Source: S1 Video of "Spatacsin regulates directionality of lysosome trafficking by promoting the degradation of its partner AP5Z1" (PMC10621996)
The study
The authors use mouse brain extracts, mouse embryonic fibroblasts (MEFs) and cultured mouse cortical neurons to ask where the protein spatacsin (gene Spg11, linked to a hereditary spastic paraplegia) is located and what role it has in lysosome behaviour and in the relation between lysosomes and the endoplasmic reticulum (ER).

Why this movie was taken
It is part of the description of lysosomes and ER in normal cells. It shows part of one living wild-type MEF, untreated apart from transfection with two markers: GFP-Sec61β (green), which labels the ER, and Lamp1-mCherry (magenta), which labels late endosomes and lysosomes, called lysosomes in the paper. Live cells were filmed on a spinning disk confocal microscope at 37°C. Single panel, two channels overlaid. One frame every 750 ms; the printed clock (min:s) runs from 00:00 to 01:05. Playback is sped up 4 times. Scale bar 3 µm.

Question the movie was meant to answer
What shapes do lysosomes have in a wild-type cell, do they move, and how do their positions and any movements relate to the ER?

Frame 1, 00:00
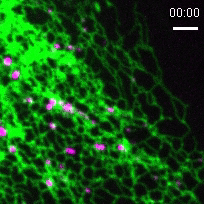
The fibroblast's ER and its late endosomes and lysosomes share a crowded cytoplasm, and the movie asks how the shape and motion of one relate to the other. GFP-Sec61β marks the ER membrane, a continuous system that here forms dense, sheet-like or tightly packed patches toward the cell interior and opens into a polygonal net of thin tubules joined at three-way junctions near the cell edge.

Lamp1-mCherry marks the lysosomes, which degrade endocytic and autophagic cargo. In other work, kinesins and dynein carry them along microtubules, motors also pull tubules from them, tubulation helps recycle membrane and reform lysosomes, and ER contacts influence their positioning and fission.

At this moment most lysosomes are round or slightly oval, up to about 1 µm across, and lie within the denser ER; only small, faint ones reach the peripheral net. Near the middle, a large lysosome lies in line with a thin Lamp1 process a few micrometres long, probably its tubule, although a separate tubular lysosome would look similar. This process runs along ER strands. Many lysosomes overlap or abut ER, but in ER this dense, light microscopy cannot prove tethering. Shared movement over time would be stronger evidence of coupling, and one frame cannot show it.

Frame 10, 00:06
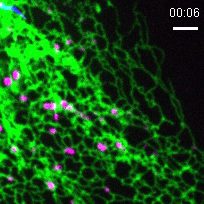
The lysosomes mix pauses with short directed runs, as expected of motor-driven traffic on microtubules, though these are unlabelled. One small lysosome in the lower net barely moved for about 3 s, then jumped roughly 2 µm within 1.5 s. Of the two large lysosomes in the interior, one travels over 2 µm past its slower neighbour; they come into apparent contact and separate again without visibly merging.

A different form also enters from the cell interior. From 00:02 a thin structure, drawn apart from the two stated channels and probably a tubular lysosome highlighted by the authors, slides along the margin of the dense ER. Its leading end covers about 3.5 µm in 3 s, then pauses with a round Lamp1 body at its rear.

In the central group, a small Lamp1 body between the two clusters joins the left one. That cluster then extends a protrusion, and by 00:06 a small body lies over 1 µm away, still linked by a faint thread, probably a tubule or bud being pulled out; fission is not shown. The thin process nearby persists along its ER strands.

The peripheral ER also remodels: one polygon at the edge opens, and a new tubule grows out and curves into a loop.

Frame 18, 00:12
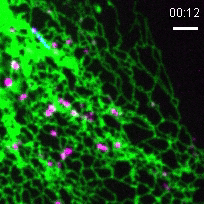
The tubular lysosome now shows itself in transit, with a round Lamp1 body at its rear. The thin highlighted part, about 3 µm long, shifts back and forth by about 1 µm until 00:10. It then runs about 3.5 µm along the dense ER within about 1.5 s, as expected of motor transport. The round body follows within about 1 µm of its rear throughout the run, so the two are probably one organelle pulled by its thin end, or firmly linked.

In the central group, the left cluster's protrusion shortens and then detaches: at 00:08 a separate small body lies between the cluster and the lysosome below, and by 00:09 it has reached that lysosome, which looks two-lobed. The pair then separates, and by 00:12 one body apparently reaches the large oval lysosome below; fusion is unproven.

The right cluster's lobes drift apart, favouring adjoining lysosomes; the thin process aligns with the lower one.

Near the cell edge, the new ER loop narrows as its outer arm closes on the neighbouring tubule, and a straight tubule grows along the margin, with no Lamp1 visible at either. The denser interior ER keeps its general layout as lysosomes travel through it.

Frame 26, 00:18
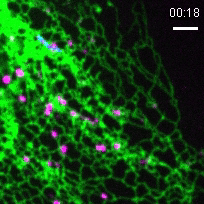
Contact between lysosomes does not commit them to fusing, and this interval shows two such encounters. The small body that had reached the large oval lysosome probably left it again: as the oval body loses its second lobe, a small lysosome appears beyond it and runs outward, covering about 5 µm by 00:15, then slows. This argues against fusion, although fission of the oval lysosome would look similar. In the left central cluster, the two lobes part at 00:15 and touch again by 00:18, as expected of separate lysosomes, not one dividing organelle.

The probable Lamp1 tubule now creeps only about 1 µm along dense ER and overlaps a round lysosome without visibly joining it. The thin central process persists along its ER strands with little net change in length, about 2.5–3 µm, so it looks held in place, not actively growing. Fast runs pass through an ER network whose overall layout holds, so lysosomes can move without dragging the whole network along.

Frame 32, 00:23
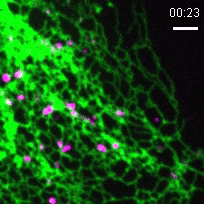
Lysosomes in this fibroblast gather at slow speed and disperse at high speed. In the central group, the right-hand lysosome creeps about 1 µm, trails a short tail, meets the lysosome at the head of the thin process by 00:21, then compacts. Just below, another pair comes together. Neither pair visibly merges, and a dense ER patch stays between the left and right clusters throughout.

The lysosome that ran outward earlier slides out of the filmed area by 00:20. A different, fainter and elongated lysosome at the outer end of the dense ER pauses, jumps about 2.5 µm within one frame around 00:21, then slows, about 4 µm farther out in all. Such stop-and-go suggests intermittent engagement of kinesin, although release from an ER contact is also possible.

The highlight appears briefly on the central process too, supporting a tubular lysosome. Faint Lamp1 remains along the upper tubule's path when its highlight vanishes at 00:23, so the highlight is an unreliable guide to length, and its loss does not show the tubule disappearing.

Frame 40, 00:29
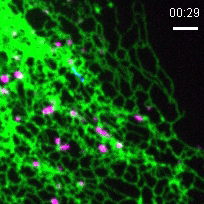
Lysosomes now run in both directions, as expected if kinesin and dynein are both at work. Of the two bodies that met at the head of the thin process, one elongates, passes its neighbour and runs outward about 4 µm between 00:26 and 00:28, roughly along the line of that process, while the other stays behind with a short tail. They were therefore probably neighbours sharing one route, perhaps a microtubule, though fusion followed by fission could look similar. The runner is still elongated at 00:29, so lysosome shape can change during transport. Nearer the edge, another lysosome moves about 3 µm outward by 00:25 and stops.

A small lysosome in the lower net travels over 5 µm inward in about 2 s; another creeps inward steadily.

The probable Lamp1 tubule, highlighted again by 00:24 in the same place, moves about 4–5 µm outward, mostly before 00:27, then slows. As it clears the round lysosome it had overlapped, a small Lamp1 body stays within about 1 µm of its rear and moves with it, so the two are probably attached.

The dense ER patch beside the left pair stays in place but loses nearly half its area around 00:28, as a faint Lamp1 body overlaps it; coupling is possible but unproven.

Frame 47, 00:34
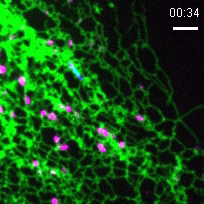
An edge ER tubule now probably grows with a lysosome at its tip. At 00:31 a small Lamp1 body lies in compact ER near the margin; one frame later one lies about 3.5 µm farther out, beyond the former network edge, where new ER tubules meet. By 00:33 it is no longer visible, and an ER tubule about 3 µm long extends beyond that point. In other cells ER tubules hitchhike on motile lysosomes (PMC8302662), although two separate Lamp1 bodies or motors on the ER itself could also explain this. A second tubule grows more slowly toward another small Lamp1 body and reaches its vicinity by 00:34, outlining a new polygon.

Beside the left central cluster, the dense ER patch stretches from a compact block into a band between 00:32 and 00:34, as a small Lamp1 body crosses it and the right-hand lysosome moves about 0.8 µm toward it. Either organelle could be reshaping the other, or both may follow the same microtubules. The cluster compacts, briefly extends a thin tail, probably a tubule, then parts into two bodies.

In the interior, a small lysosome appears against a large one at 00:31 and by 00:34 lies over 2 µm away, split off or simply uncovered.

The probable tubule stays nearly still, and its highlight now includes the trailing Lamp1 body, favouring attachment. The earlier outward runner has stalled but remains elongated.

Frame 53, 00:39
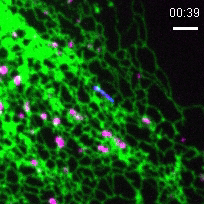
Motor pulling at one end probably drives the Lamp1 tubule. It stays almost still until about 00:36 and bends. By 00:37 its outward end has advanced while its rear, with the round Lamp1 body, holds back; the rear then catches up, carrying the tubule about 4 µm outward with its roughly 3 µm length kept. A brief hold at the rear, perhaps by drag or an ER contact, would explain this order.

Two lysosomes give possible signs of budding. Deeper in the cell, one elongates and grows a thin tail, and around 00:37 a small Lamp1 body appears beyond its opposite end and ends about 3 µm away. The clearer candidate is the lower of two neighbouring lysosomes: it extends a short tail at 00:36, and one frame later the tail is gone and a faint Lamp1 body lies about 1.5 µm away along the same line. A separate lysosome entering focus would look similar. That lysosome and its neighbour then close their gap into one elongated outline, which could be docking or fusion.

The dense ER patch is larger again by 00:35 as the small body beside it joins its neighbour, then shrinks again by 00:38 with no bright lysosome crossing it, which weakens the case that passing lysosomes reshape it. At the cell edge, the recently grown ER tubule retracts, so its polygon opens again.

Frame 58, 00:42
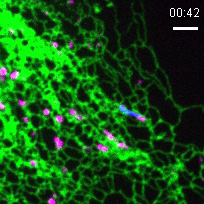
The probable Lamp1 tubule now meets a lysosome, putting two lysosome shapes end to end. The tubule barely advances at first, jumps about 2 µm within one frame by 00:40, and bends as its outward end moves on. By 00:42 that end touches a lysosome that had moved about 3 µm outward around 00:24 and then stalled, and that has shifted only about 0.5 µm back toward it. The tubule therefore covers most of the gap, along strands of dense ER, probably on a shared microtubule. This could be docking, fusion or close passage. The highlight briefly takes in the lysosome too, but cannot prove continuity.

In the central group, one lysosome loses its inner extension, then its neighbour elongates toward it. A small body may have passed between them, or each may simply have changed shape. Beside them, dense ER extends outward as a band about 2–3 µm long, although these lysosomes travel little. Local ER remodelling thus need not accompany long lysosome runs.

Deeper in, an elongated lysosome holds its orientation, then abruptly turns and shortens at 00:42.

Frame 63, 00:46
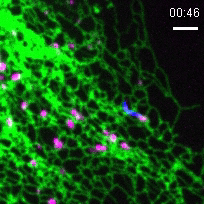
The probable Lamp1 tubule and the lysosome at its outer end now stay together for nearly 4 s, which argues against the brief passage considered earlier and favours docking or a stable connection; fusion remains unproven. Their junction advances only about 0.3 µm while the tubule's rear swings sideways by 00:44, leaving the tubule sharply bent along the ER mesh. A second motor pulling on the rear, or a crossing microtubule, could explain this.

Deeper in, one lysosome elongates while moving about 1.7 µm outward, then rounds up by 00:45 beside an existing pair. A small body vanishes from below another lysosome as a similar one appears 3 µm farther inward and continues along the same line, so it probably ran inward, although joining its neighbour is possible.

In the central group, an elongated lysosome resolves into a small body and a rounder one, favouring neighbours or a constriction. The dense ER band beside them loosens into mesh, so this ER remodelling is again reversible.

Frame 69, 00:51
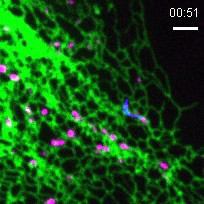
Inward transport, probably by dynein, now dominates in the lower periphery. A large lysosome enters from the edge of the filmed area at about 00:48 and runs inward beside a bright ER strand, covering roughly 5 µm in 3 s, faster before 00:49 than after; a fainter Lamp1 body follows. A small lysosome in the neighbouring thin net covers a similar distance more evenly.

Deeper in, a small lysosome, probably the one that had just run inward, reverses and retraces its line outward, covering about 5 µm in all. Such a turn within one frame suggests a switch between dynein and kinesin on one track. As it approaches, a larger one shifts inward, elongates and lies beside it around 00:48; the small one then appears beyond it, and the larger follows outward. They probably passed on nearby tracks; brief content exchange cannot be excluded.

The lysosome that rounded up beside the central pair departs by about 1.2 µm, so that contact was transient. In contrast, the probable Lamp1 tubule stays bent and joined to its lysosome, now for about 9 s, further favouring stable docking or continuity over chance passage.

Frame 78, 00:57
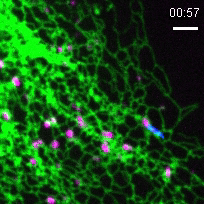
The probable Lamp1 tubule passes the lysosome it had touched for over 10 s, which corrects my leaning towards stable docking or continuity. Its rear straightens by 00:55, it straddles the lysosome by 00:57, then lies on the outward side, having moved about 3 µm while the lysosome stays nearly still. Release of a rear anchor and renewed kinesin pulling would explain this; retraction into the lysosome and regrowth from its far side is a less likely alternative.

Deeper in, an elongated outline splits at 00:53. One body runs about 2 µm to another round lysosome; they turn about each other and shift together, still resolved as two. This favours adjoining lysosomes over fusion. Nearby, two small lysosomes travel about 3.5 µm together at a steadier pace, suggesting a shared track or physical link.

At the cell edge, the ER extends: a single tubule gains a second arm and becomes a narrow loop at 00:54, and fine tubules outline new space beside it. No lysosome sits at the growing tips, but a small one passes within about 2 µm of the loop's base in that same frame and parks on a neighbouring ER junction by 00:56, so a link cannot be excluded.

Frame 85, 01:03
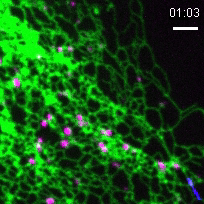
Transport now carries the probable Lamp1 tubule away from the lysosome it had passed, and that lysosome soon follows. The tubule advances about 2 µm by 00:58 and slows, with its leading end bent at 01:00. It runs outward again after 01:01, for roughly 8 µm in all, along ER that thins toward the edge. The lysosome leaves after 00:59, nearly reaches the tubule's rear by 01:01 and then falls behind. Their shared route suggests one microtubule or a bundle, and their independent stops and starts further weaken stable fusion.

Deeper in, one of two adjoining lysosomes jumps about 1.3 µm away at 01:00, then returns beside its partner by 01:03. Alternating motors or an elastic tether could explain this, and they are clearly separate organelles.

At the cell edge, the narrow ER loop opens as one arm bows outward, enclosing a wide polygon without visible lysosomes, so this ER remodelling probably does not need a lysosome alongside.

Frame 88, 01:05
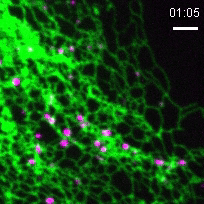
Motor-driven exit, reversible contact and possible budding all show up among this fibroblast's lysosomes in the last two seconds. The probable Lamp1 tubule accelerates outward: its rear advances about 2.5 µm within one frame, and by 01:04 it has left the filmed area, so its loss is not disassembly. Behind it, a peripheral lysosome elongates, and by 01:05 a faint Lamp1 body lies over 1 µm away, either a detached bud or a separating neighbour.

Deeper in, the adjoining pair pivots by nearly a right angle yet remains two bodies. A straighter ER strand now lines up with it, suggesting shared microtubules or coupling. Nearby, a thin lysosome slides about 1.5 µm inward and turns within an ER patch that becomes less compact at the same time, which fits local coupling without showing which organelle leads; such patches also change without a clear lysosome run.

Over the movie, round and tubular lysosomes move mostly within dense ER, while edge ER remodels sometimes with a lysosome at the new tubule's tip and sometimes with none visible.

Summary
Lysosomes in this wild-type fibroblast alternate pauses with fast runs in both directions through an ER that constantly remodels, as expected of kinesin and dynein on microtubules (unlabelled). Most are round or oval. A thin structure about 3 µm long, highlighted by the authors and probably a Lamp1 tubule, enters from the interior at 00:02–00:05, runs along dense ER at 00:10–00:12, moves outward at 00:24–00:27 and 00:37–00:40, sits bent against a lysosome from 00:42, passes it by 00:57 and leaves over the edge of the field by 01:04. Its highlight is missing only at 00:23 and resumes in the same place, and a round Lamp1 body accompanies its rear on the runs before 00:43, so it is probably one organelle throughout.

Lysosomes meet, pivot and part (00:15–00:18, 00:21–00:28, 00:53–01:05). A small body detaches from a cluster at 00:08, and others resemble budding (00:37), but fission and fusion are not proven. Dense ER beside the central lysosomes shrinks and grows repeatedly (00:28, 00:31–00:35, 00:38). Edge tubules extend and enclose new polygons, at 00:32 with a small lysosome at the new tips, elsewhere mostly with none in contact (00:05, 00:54–01:03).

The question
The movie answers partly. Lysosomes clearly have different shapes: round or oval bodies (00:00), and thin, flexible tubules, best seen at 00:39 and 00:51, although the highlight cannot fix their exact length. They clearly move, with pauses, creeping, reversals and runs of several micrometres (00:26–00:28, 00:45–00:51, 01:01–01:03).

Most larger lysosomes lie within or beside dense ER, and few enter the thin net (00:00, 01:05). The best sign of shared movement is at the edge, where an ER tubule probably grows with a lysosome (00:31–00:33), as known from other cells (PMC8302662). Long runs otherwise leave the overall ER layout intact, and the dense patch also changes without a bright lysosome crossing it. Chance overlap is likely in dense ER, so neither tethering nor which organelle drives the other is shown.

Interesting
1. A small Lamp1 body jumps about 3.5 µm outward to the meeting point of new ER tubules at 00:32 and is then gone as an ER tubule extends beyond it. The lysosome may pull the ER, or both may ride one microtubule. I am fairly sure of the coincidence in place and time, less sure that it is one body. Test: film edge ER and lysosomes faster with microtubules labelled, and remove a lysosome–ER tether or kinesin adaptor.

2. The tubule bends while its outward end rests against a lysosome (00:42–00:51), then passes it. Opposing motors or a rear anchor could explain this; I am moderately sure that it passed. Test: image microtubules at higher speed and inhibit dynein acutely, and photoactivate a lysosomal membrane marker to exclude fusion and regrowth.

3. Several small lysosomes in and near the thin net on the side away from the inward runs stay within about 1.2 µm from 00:39 to 01:05, yet one of them had moved about 4 µm through the same meshes just before, and small ones elsewhere in the net run about 5 µm. The mesh alone therefore does not hold them; regional anchoring or few active tracks could. I am fairly sure of the difference, not its cause. Test: label microtubules and map lysosome and ER mobility together, then disrupt ER contacts.

